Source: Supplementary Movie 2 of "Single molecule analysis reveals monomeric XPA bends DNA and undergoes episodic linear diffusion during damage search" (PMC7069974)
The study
The authors use purified human XPA, a nucleotide excision repair protein, and single-molecule methods to study how it binds DNA and searches it for damage. No cells are filmed.

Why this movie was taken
It appears to belong to the DNA tightrope assay, in which long DNA molecules (>40 kbp) are suspended between 5 µm poly-L-lysine-coated silica beads in a flow cell. His-tagged XPA is labelled through an anti-His antibody with a quantum dot (605 or 705 nm), excited by an obliquely angled 488 nm laser; the bright spot reports the labelled protein. The description of the assay mentions no DNA stain. Single greyscale panel; faint large circles in the first frame are about the size of the beads. In this assay movies usually last 300 s at about 10 to 12.5 frames per second, with flow off. The printed clock runs from 00:00 to 04:59 (min:s). Scale bar 2 µm. The text available does not say which DNA (undamaged, UV-treated or carrying AAF adducts), XPA version (full-length or truncated) or buffer is shown.

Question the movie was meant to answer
How does the position of the labelled particle behave over the observation, and does it remain visible?

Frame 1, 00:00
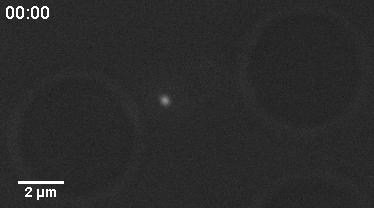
XPA is a nucleotide excision repair protein that helps verify bulky DNA lesions and assemble the repair complex around them, so it must find rare damaged sites among a vast excess of normal base pairs. In principle it can reach a site by colliding from solution, by sliding along the helix while staying in loose contact, or by hopping over short distances; tight contact at a lesion, or at another favourable site, would hold it still. Here a long DNA molecule is presumably strung between silica beads, away from the surface, and the quantum dot, attached through an antibody to XPA's His tag, reports where the protein is. With no flow, thermal motion should drive any travel along the DNA.

At the start, one labelled particle sits in the gap between two beads, nearer one of them and close to the line joining them, as expected for XPA on an unstained tightrope. Its compact spot suggests it is held, since a free dot would probably blur or leave focus, but the spot is diffraction-limited and cannot tell one XPA from several. A single frame cannot separate sliding from pausing; the next five minutes will test movement and persistence, with dot blinking able to mimic dissociation.

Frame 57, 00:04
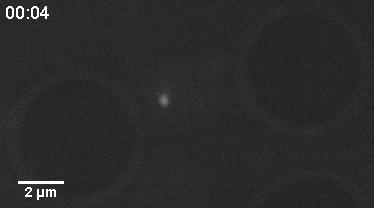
XPA stays bound at essentially one place over these four seconds, with no net travel along the DNA. The labelled particle wavers by only about 0.1 µm or less and without a consistent direction, no more than localisation error and thermal jiggling of the suspended DNA could produce. A protein sliding freely at even 0.01 µm²/s would typically have moved about 0.3 µm in this time, so XPA is probably paused or moving very slowly, perhaps in tight contact with a damaged or otherwise favourable site. Four seconds is too short to tell a stable hold from a pause between sliding episodes.

The modest brightness changes fit quantum-dot flicker and give no sign of XPA leaving. Just before 0:04 a second, smeared label appears about 0.8 µm from XPA; half a second later only a faint haze remains beside it, and XPA has not shifted. It was probably an unbound dot or dot-labelled protein crossing the focus without being captured. Its brief visit contrasts with the compact, persistent spot, which supports the idea that this particle is held on DNA.

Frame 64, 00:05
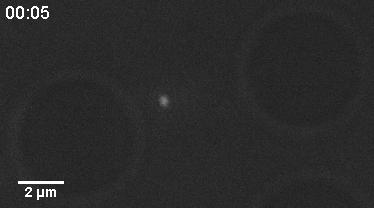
XPA remains bound at the same place on the presumed DNA, with no visible change of state over this further second. The labelled particle's centre shifts by only a few hundredths of a micrometre, which is within localisation error and the jitter of the suspended molecule. This extends the hold to about five seconds, but so short a step adds little to the case for a stable complex over a pause or very slow sliding.

The slightly dimmer, rounder spot is most likely ordinary quantum-dot flicker or a small focus change, and gives no evidence that XPA has loosened its grip or lost a partner.

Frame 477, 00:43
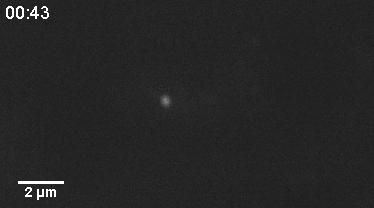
XPA keeps its hold on the presumed DNA, extending the observed stay at nearly one place to about 43 seconds. The labelled particle ends within about 0.1 µm of where it was at 5 seconds and strays little more than 0.1 µm from its mean position. From 0:31 to 0:32 it sits about 0.08 µm toward the farther bead for roughly two seconds, then returns. That shift runs along the presumed DNA, so it could be a short local slide of a few hundred base pairs or a brief stretch of the DNA itself. Free sliding at 0.01 µm²/s would typically have spread XPA about 0.9 µm, so this weakens the idea of a brief pause in fast sliding and favours stable binding or tightly confined motion. Without knowing the DNA, the site cannot be called a lesion.

A diffuse patch less than 1 µm away at 18 seconds has gone within a few seconds, and a smeared label crosses about 2 µm away at 0:32, both probably unbound and not captured. The bead outlines vanish abruptly near 0:06, probably because the light that showed the beads was switched off; the particle stays put through this change.

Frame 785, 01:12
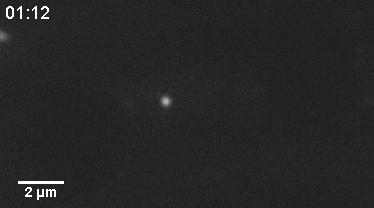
XPA holds its place for another half minute, taking the observed stay to 72 seconds. Its mean position along the DNA hardly changes, so the small shift seen near 30 seconds did not lead to travel. Even slow sliding at 0.001 µm²/s would typically have spread it about 0.24 µm in this interval, which strengthens the case for a stable complex or very tight confinement. The remaining jiggle is nearly twice as large across the bead-to-bead direction as along it (about 0.034 against 0.020 µm). A taut thread fixed at both ends should sway sideways like this, so XPA is probably on a suspended DNA, and a dot stuck to a surface becomes less likely.

The particle has brightened gradually and by 1:10 is roughly a quarter brighter than at 43 seconds. Lit quantum dots can brighten with time [PMC3432116], so this need not mean more XPA has joined. A bright label lies about 4.4 µm from XPA at 1:07, and two separate ones lie 6.5 to 7.3 µm away at 1:11, less than 1 µm apart. They are probably unbound dots or labelled protein; none is seen joining or displacing the held particle.

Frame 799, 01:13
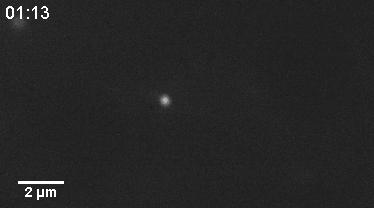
XPA remains held at its site while what are probably one or two free labelled particles wander through the solution nearby. The held particle shifts by only about 0.05 µm, within localisation error and DNA jiggle, so this extra second adds little to the 72-second hold.

The label at the edge of the field enters by about 1.7 µm, broadens as if leaving focus, then a dimmer one appears about 1.9 µm away in a different direction. If this is one particle, its changing direction fits three-dimensional Brownian motion better than flow or sliding along a single DNA, but two labels lay here together a second earlier, so the sightings may not be of the same one. They could be bare dots or dot-labelled XPA, and they stay 6 to 7 µm from the held particle, so no capture or exchange is seen. The contrast supports the view that the held particle is tethered.

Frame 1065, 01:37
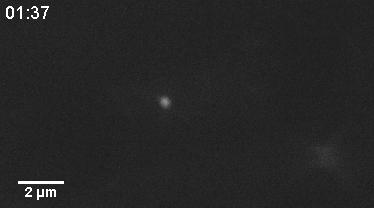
XPA keeps its grip for another 24 seconds, extending the hold to about 97 seconds, but makes two small, reversible excursions along the DNA. At 1:16 the held particle shifts about 0.1 µm toward the nearer bead for about a second, and near 1:27 it shifts about 0.1 µm toward the farther bead for one to two seconds; each time it comes back. These could be short local slides of roughly 300 base pairs or brief movements of the DNA segment under it. Sliding at 0.001 µm²/s would typically have carried it about 0.22 µm, with no tendency to return, so the returns favour tight confinement around one site.

At 1:21 a blurred streak about 1 µm long lies beside XPA, its near end roughly 0.6 µm away. It is probably a dot, bare or protein-bound, diffusing fast enough to smear within one exposure. Soon no streak remains, and the held particle has neither shifted nor brightened, so there is no sign of capture or displacement. Proximity in projection need not mean contact, since the streak is out of focus. The hazy patches at 1:25 and 1:37 lie farther off, and the mild dimming of the held dot fits flicker or defocus.

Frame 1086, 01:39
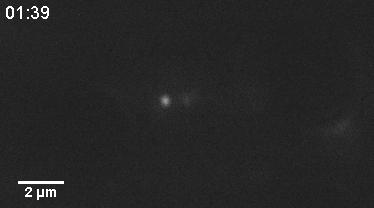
XPA keeps its hold for two more seconds, to about 99 seconds, staying within roughly 0.1 µm of its site while other labelled particles move around it.

A distant label, 7 to 8 µm away, sharpens into focus, smears first mostly along the bead-to-bead direction and then across it, and fades again by 1:39. Its changing smear shows rapid jiggling, yet it shifts only about 0.4 µm between moments roughly half a second apart. A single free quantum dot, with an expected diffusion coefficient around 10 µm²/s, would typically travel several micrometres in that time. My reading of distant patches as simply free label may therefore be too simple: this one could be a dot on a slack or dangling DNA, or a larger aggregate.

Nearer XPA, a faint haze appears about 1.5 µm away, vanishes, then one reappears about 1 µm away. These may be different out-of-focus particles, and no capture, exchange or displacement is visible.

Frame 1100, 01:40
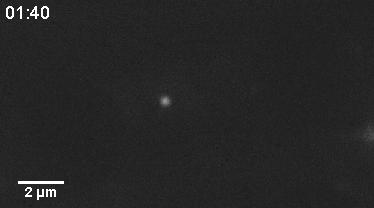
XPA stays held, its labelled particle shifting by only a few hundredths of a micrometre, within localisation error, so the hold reaches about 100 seconds. The faint haze that lay about 1 µm from it is gone by the next sampled moment, roughly half a second later. XPA has neither brightened nor moved, so that neighbour was probably passing out of focus, with no sign that it joined or displaced the bound protein.

The distant label also disappears, and a diffuse patch then shows at the edge of the field about 1.3 µm from its last position, nearly 9 µm from XPA. If this is the same particle, it ranges more widely than the 0.4 µm steps suggested, which weakens the idea of a short tether; a long, slack DNA or a slowly diffusing aggregate would still fit. The gap between sightings could be defocus, blinking or an excursion out of view, and a second free particle is equally possible.

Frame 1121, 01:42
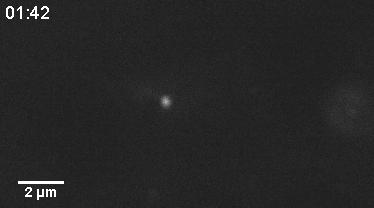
XPA holds on for two more seconds, reaching about 102 seconds, its labelled particle shifting by no more than about 0.05 µm, within localisation error. That adds little to the case for a stable complex. A faint haze lies within about 1 µm of it at 1:42, with no sign of capture or displacement.

The distant label, still roughly 8 to 9 µm from XPA, seems to move in depth as well as sideways. It reappears about 2 µm from its 1:40 position, vanishes, then returns and spreads into a dim disc nearly 2 µm wide, as expected of an emitter drifting out of the focal plane. If this is one particle, its range further weakens the short-tether idea. A freely diffusing aggregate seems more likely, since a single dot should escape the region sooner, though successive separate dots or a long, slack DNA remain possible. The held particle stays compact throughout, so the focus itself has probably not drifted.

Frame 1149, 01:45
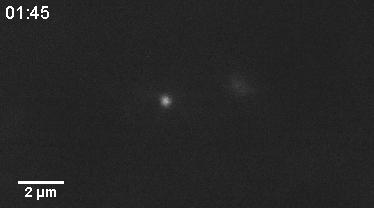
XPA keeps its hold through another three seconds, to about 105 seconds, its labelled particle shifting by no more than about 0.05 µm, within localisation error and DNA jiggle. The faint haze that lay within 1 µm of it has gone without the held particle brightening or moving, so again there is no sign of capture or exchange.

The distant label spreads and fades within about a second, completing the drift out of focus suggested at 1:42. At 1:45 a blurred, slightly elongated patch appears about 3.3 µm from XPA and nearly 5 µm from that disc. Free diffusion at around 2 µm²/s could carry one particle that far in three seconds, but with no continuous track a second dot or labelled protein arriving from another depth is just as likely. The patch's blur puts it out of focus or moving during the exposure, unlike the compact held particle, so it is probably unbound.

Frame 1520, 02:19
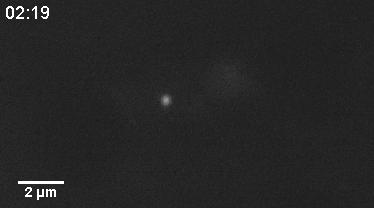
XPA keeps its hold for another 34 seconds, reaching about 139 seconds, but spends eight of them at a second position. Near 2:06 the labelled particle steps about 0.1 µm toward the nearer bead within about half a second, stays there until 2:14, then steps back just as abruptly. The step runs along the presumed DNA and spans roughly 300 base pairs, while the bead shadows stay where they were, so stage drift does not explain it. The spot does not dim or change width, which argues against a second dot blinking. XPA may be moving between two favourable sites, or the DNA segment carrying it may be shifting or looping; the movie cannot separate these. Sliding at 0.001 µm²/s would typically have spread it about 0.26 µm without an abrupt return, so confinement still fits best.

Other labels come close, within 0.7 µm at 1:46 and 1:50 and about 1.3 µm at 2:09, and are soon gone, with no lasting capture. A broad haze 2 to 3 µm away at 1:56 and again at 2:19 may be one slow out-of-focus particle or several unbound ones passing; its absence between sightings prevents linking them.

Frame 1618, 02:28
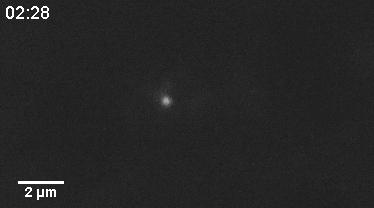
XPA keeps its hold to about 148 seconds while what is probably a second, unbound label comes close to it. The held particle stays within about 0.07 µm of its site. Sliding at 0.001 µm²/s would typically have spread it only about 0.13 µm in nine seconds, so this short interval adds modestly to the case for a stable complex. The particle brightens by 2:22 and is slightly dimmer again at 2:28, supporting flicker or a small focus change behind the earlier dimming.

At 2:28 a faint haze extends from the spot to roughly 0.7 µm away, to one side of the bead-to-bead line. The compact core has not moved, so a passing out-of-focus dot or labelled protein is more likely than XPA sliding or letting go. The haze is only just present at this last moment, so capture cannot yet be judged.

The broad haze of 2:19 gives way within half a second to a compact label about 3 µm from XPA, probably the same particle drifting into focus. It lies well off the bead-to-bead line, barely moves for half a second, and is gone by the next sample, so it is probably unbound.

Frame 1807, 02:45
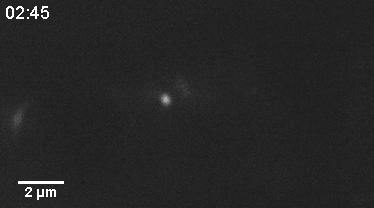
XPA keeps its hold for another 17 seconds, reaching about 165 seconds, but twice moves to the position nearer the closer bead that it visited before. The labelled particle steps about 0.1 µm along the DNA near 2:31 and is back by 2:36, then steps again near 2:39 and is back by 2:44; each change takes half a second to about two seconds. The displaced position is the same within about 0.02 µm as at 2:06, so XPA appears to alternate between two preferred positions roughly 300 base pairs apart. It may be making short slides or hops between two favourable sites, or the DNA under it may switch between two configurations. Random sliding at 0.001 µm²/s would typically have spread it about 0.18 µm and would not return so exactly.

The close approach seen at 2:28 did not end in a visible capture: the haze is absent at 2:31, and the held particle shows no lasting brightening. The first step comes about three seconds after that approach, but the second has no such visitor, so a link is unsupported.

By 2:45 another faint haze lies about 1 µm away, and a smeared patch roughly 1.2 µm long appears about 6.5 µm off, probably separate unbound labels.

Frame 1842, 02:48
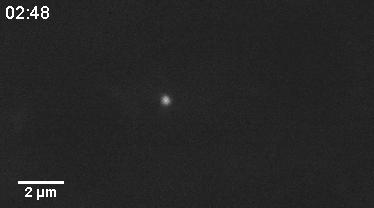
XPA keeps its hold to about 168 seconds, and the neighbouring label again comes close without a visible capture. The held particle wobbles by roughly 0.1 µm and ends within about 0.05 µm of where it started. Over three seconds, sliding at 0.001 µm²/s would typically spread it only about 0.08 µm, so this interval alone cannot separate a fixed complex from very slow sliding; the evidence for a stable complex rests on the long hold.

The haze that lay about 1 µm away shifts round XPA within about half a second, then is gone by the next sampled moment. The held spot is neither lastingly brighter nor displaced, so an unbound label passing at another depth is the simplest reading.

The distant smeared label moves out past the edge of the field in a similar time, and a much fainter haze appears near its earlier position by 2:48. It could be the same particle returning out of focus or a different one.

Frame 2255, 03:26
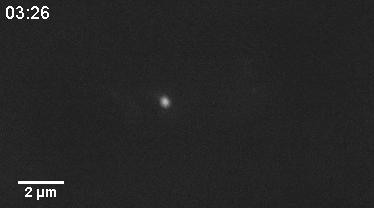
XPA keeps its hold for another 38 seconds, bringing the observed stay to about 206 seconds, and stays at its usual position with no repeat of the earlier 0.1 µm steps. The labelled particle remains within about 0.1 µm of its site at each sampled moment, whereas sliding at 0.001 µm²/s would typically have spread it about 0.28 µm. This supports a stable complex or tight confinement, though in one such interval motion near 0.0001 µm²/s would spread it only about 0.09 µm and could hide in DNA sway and localisation error. One long stay also cannot give a dissociation rate. The particle is dimmer on average from 2:52 to 3:14, with wide flicker, and recovers without moving away, as expected of a dot.

At 3:20 a faint streak lies about 0.8 to 1.5 µm from XPA; six seconds later it is gone and a dim haze lies on the other side. These are probably unbound labels passing. A barely detectable patch about 4 µm away stays in one place, at the edge of the farther bead. It has been there since the first half minute, and it could be a dot stuck to the bead, label near the DNA's anchor, or bead glow.

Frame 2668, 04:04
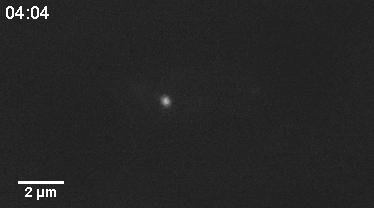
XPA keeps its hold for another 38 seconds, taking the observed stay to about 244 seconds. The labelled particle remains within roughly 0.1 µm of its site at each sampled moment and ends about 0.05 µm from where it began, whereas sliding at 0.001 µm²/s would typically have spread it about 0.28 µm. Taken with the earlier intervals, the limit is now tighter: even 0.0001 µm²/s would typically have spread XPA about 0.22 µm over 244 seconds, yet its mean position along the DNA is within about 0.05 µm of where it began.

The persistence also implies that the links from XPA through the antibody to the dot have lasted, provided no particle was replaced between samples. The particle dims slightly at 3:39 and recovers, fitting flicker. Its visibility at every sampled moment could mean short, missed dark periods or more than one dot on the particle.

At 3:58 a faint haze lies about 0.5 µm from XPA and is gone within a second without displacing it, probably unbound label passing. The barely visible patch about 4 µm away shows again at 4:04, still at the edge of the farther bead.

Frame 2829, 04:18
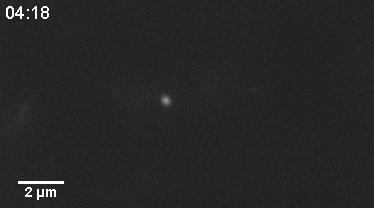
XPA keeps its hold for another 14 seconds, taking the observed stay to about 258 seconds. The labelled particle remains within about 0.1 µm of its site at each sampled moment and ends within about 0.05 µm of where it began, whereas sliding at 0.001 µm²/s would typically have spread it about 0.17 µm. The hold is longer but no better explained: a stable complex or tight confinement still fits best. What jiggle remains is mainly across the DNA, as a suspended thread would sway. The particle dims at 4:09, recovers, and is dimmer again at 4:18 without moving away, as expected of dot flicker or small focus changes.

Diffuse patches 6 to 7 µm away and fainter haze nearer XPA come and go, probably unbound label, with no capture seen. The barely visible patch about 4 µm away shows again at 4:16 and 4:18 in nearly the same place as at 4:04, at the edge of the farther bead. That favours a fixed emitter, perhaps a dot stuck to the bead or label at the DNA's anchor, although bead glow or another fixed optical feature would look the same.

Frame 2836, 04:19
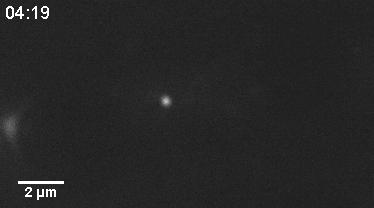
XPA keeps its hold to about 259 seconds, shifting by no more than about 0.05 µm, within localisation error. One more second adds little to the case for a stable complex. The particle is brighter again, so the dimming at 4:18 was reversible, as expected of dot flicker or a small focus change rather than loss of label.

The diffuse patch at the edge of the field brightens and lies about 0.8 µm from its earlier position, now nearly 7 µm from XPA. If this is one particle, it has moved sideways and probably closer to focus, while staying blurred. So short a step is less than a single free dot would typically make in a second, so a slower aggregate, a loosely tethered label or a second free particle are all possible. It is moving away from XPA, with no capture or exchange. The barely visible patch about 4 µm away is not clear now, so its identity stays open.

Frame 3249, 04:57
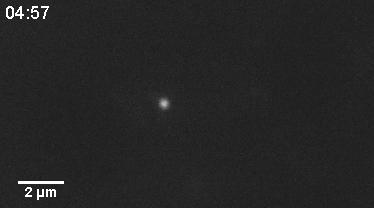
XPA keeps its hold through another 38 seconds, so the observed stay reaches about 297 seconds, but near its end it steps again along the DNA. The labelled particle sits at its usual position until 4:54, then moves about 0.1 µm toward the nearer bead within about a second and is still there at 4:57. This is the position it occupied at 2:06, 2:31 and 2:39, so XPA has probably returned to a second preferred position, or the DNA under it has shifted again; the start of free travel is less likely. The apparent shift at 4:38 was different: it lay across the DNA, came and went between samples, and fits sway. Sliding at 0.001 µm²/s would typically have spread XPA about 0.28 µm.

The record therefore fits a long-lived, tightly confined complex, and this stay is only a lower limit on its lifetime because no release is seen. Whether a lesion holds XPA cannot be judged without knowing the DNA.

The edge patch is gone by 4:26. A label overlaps XPA's edge at 4:31 and a fainter one lies about 2.4 µm away at 4:32; both are soon gone, and a haze lies about 1.5 µm away at 4:51. These are probably unbound labels passing, with no lasting capture seen.

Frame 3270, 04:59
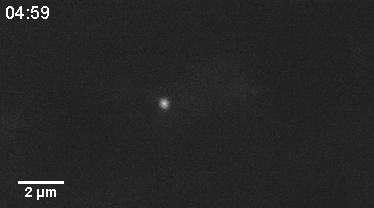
XPA still holds on when the recording ends, so the stay lasts at least about 299 seconds and is cut off by the end of filming, with no release seen. Over these two seconds the labelled particle shifts by no more than about 0.05 µm along the DNA. It remains at the position it stepped to at 4:54, so the offset has neither grown into travel nor reversed, and the interval is too short to show whether it will. Brightness dips and recovers, as expected of dot flicker.

A faint haze about 1.2 µm from XPA at 4:58 fades within about a second without capture, probably unbound label. The barely visible patch about 4 µm away shows again in the same place, at the edge of the farther bead, further favouring a fixed emitter or optical feature over passing label.

Overall, the record fits a long-lived complex confined to about 0.1 µm of DNA, mostly at one position with repeated short visits to a second. It cannot show whether a lesion holds it, how many XPA molecules are present, or how long such complexes usually last.

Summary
XPA helps recognise and verify damage during nucleotide excision repair, so it must find rare sites along DNA by collision, sliding or hopping, then hold on. Here a quantum dot attached to XPA reports its position on a presumed, unstained DNA suspended between beads. From 0:00 to 4:59 one labelled particle stays within about 0.15 µm of one place. It jiggles about twice as much across the bead-to-bead direction as along it, as a suspended DNA should sway. Along the DNA it mostly keeps one position, but it steps about 0.1 µm (roughly 300 base pairs) toward the nearer bead at 2:06, 2:31, 2:39 and 4:54, with a one-second visit at 1:16. It returns each time except the last, when filming ends. Short shifts the other way occur at 0:31 and 1:27. Sliding at 0.001 µm²/s would typically have spread it about 0.8 µm, so a long-lived, tightly confined complex fits best. Its brightness rises over the first minute, then flickers, as dots can. Blurred labels, probably unbound dots or labelled protein, pass at 0:04, 1:13, 1:21 and 1:45, and a haze comes close at 2:28, with no visible capture or exchange. No release is seen, so the stay lasts at least about 299 seconds.

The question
The movie answers this clearly for this particle: it remains visible at every moment examined, about twice a second, and stays nearly stationary for the whole recording. The frames at 0:00, 1:13, 1:45, 3:26 and 4:59 show the compact spot within about 0.15 µm of one place. Briefer dark periods or excursions could be missed. Free sliding at 0.0001 µm²/s would almost always have spread it more than is seen over five minutes; motion near 0.00002 µm²/s or below is not excluded. In other work, XPA tightrope events were sorted into stationary ones and ones moving 130 nm or more [PMC8602339], and these 0.1 µm steps are smaller than that. The movie does not establish why XPA stays. The DNA is unseen and its damage state unknown, and one uncompleted stay gives no typical lifetime. The sideways sway makes surface attachment unlikely without excluding it.

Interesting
1. The held particle switches between two positions about 0.1 µm apart along the DNA, while the bead shadows do not move and the spot does not consistently dim (fairly sure of the steps, unsure of their cause). XPA may hop between two favourable sites, or the DNA may shift, loop or slip at an anchor. A second dot fixed elsewhere on the DNA, and experiments with defined, widely spaced lesions, could separate these.

2. The faint patch 3.5 to 4 µm away sits in one place at the edge of the farther bead from the first half minute on. It could be label stuck to the bead, XPA near the DNA's anchor, or bead glow, so my earlier suggestion of a second label bound along the DNA is weakened (low confidence). Refocusing, no-XPA controls and DNA staining could separate these.

3. Labels pass near the held particle without visible capture. They may be dots lacking XPA, pass at another depth, or meet DNA with few favourable sites; brief binding could be missed (low confidence). Two-colour XPA and antibody, faster imaging, and comparison of undamaged with defined-lesion DNA would test this.

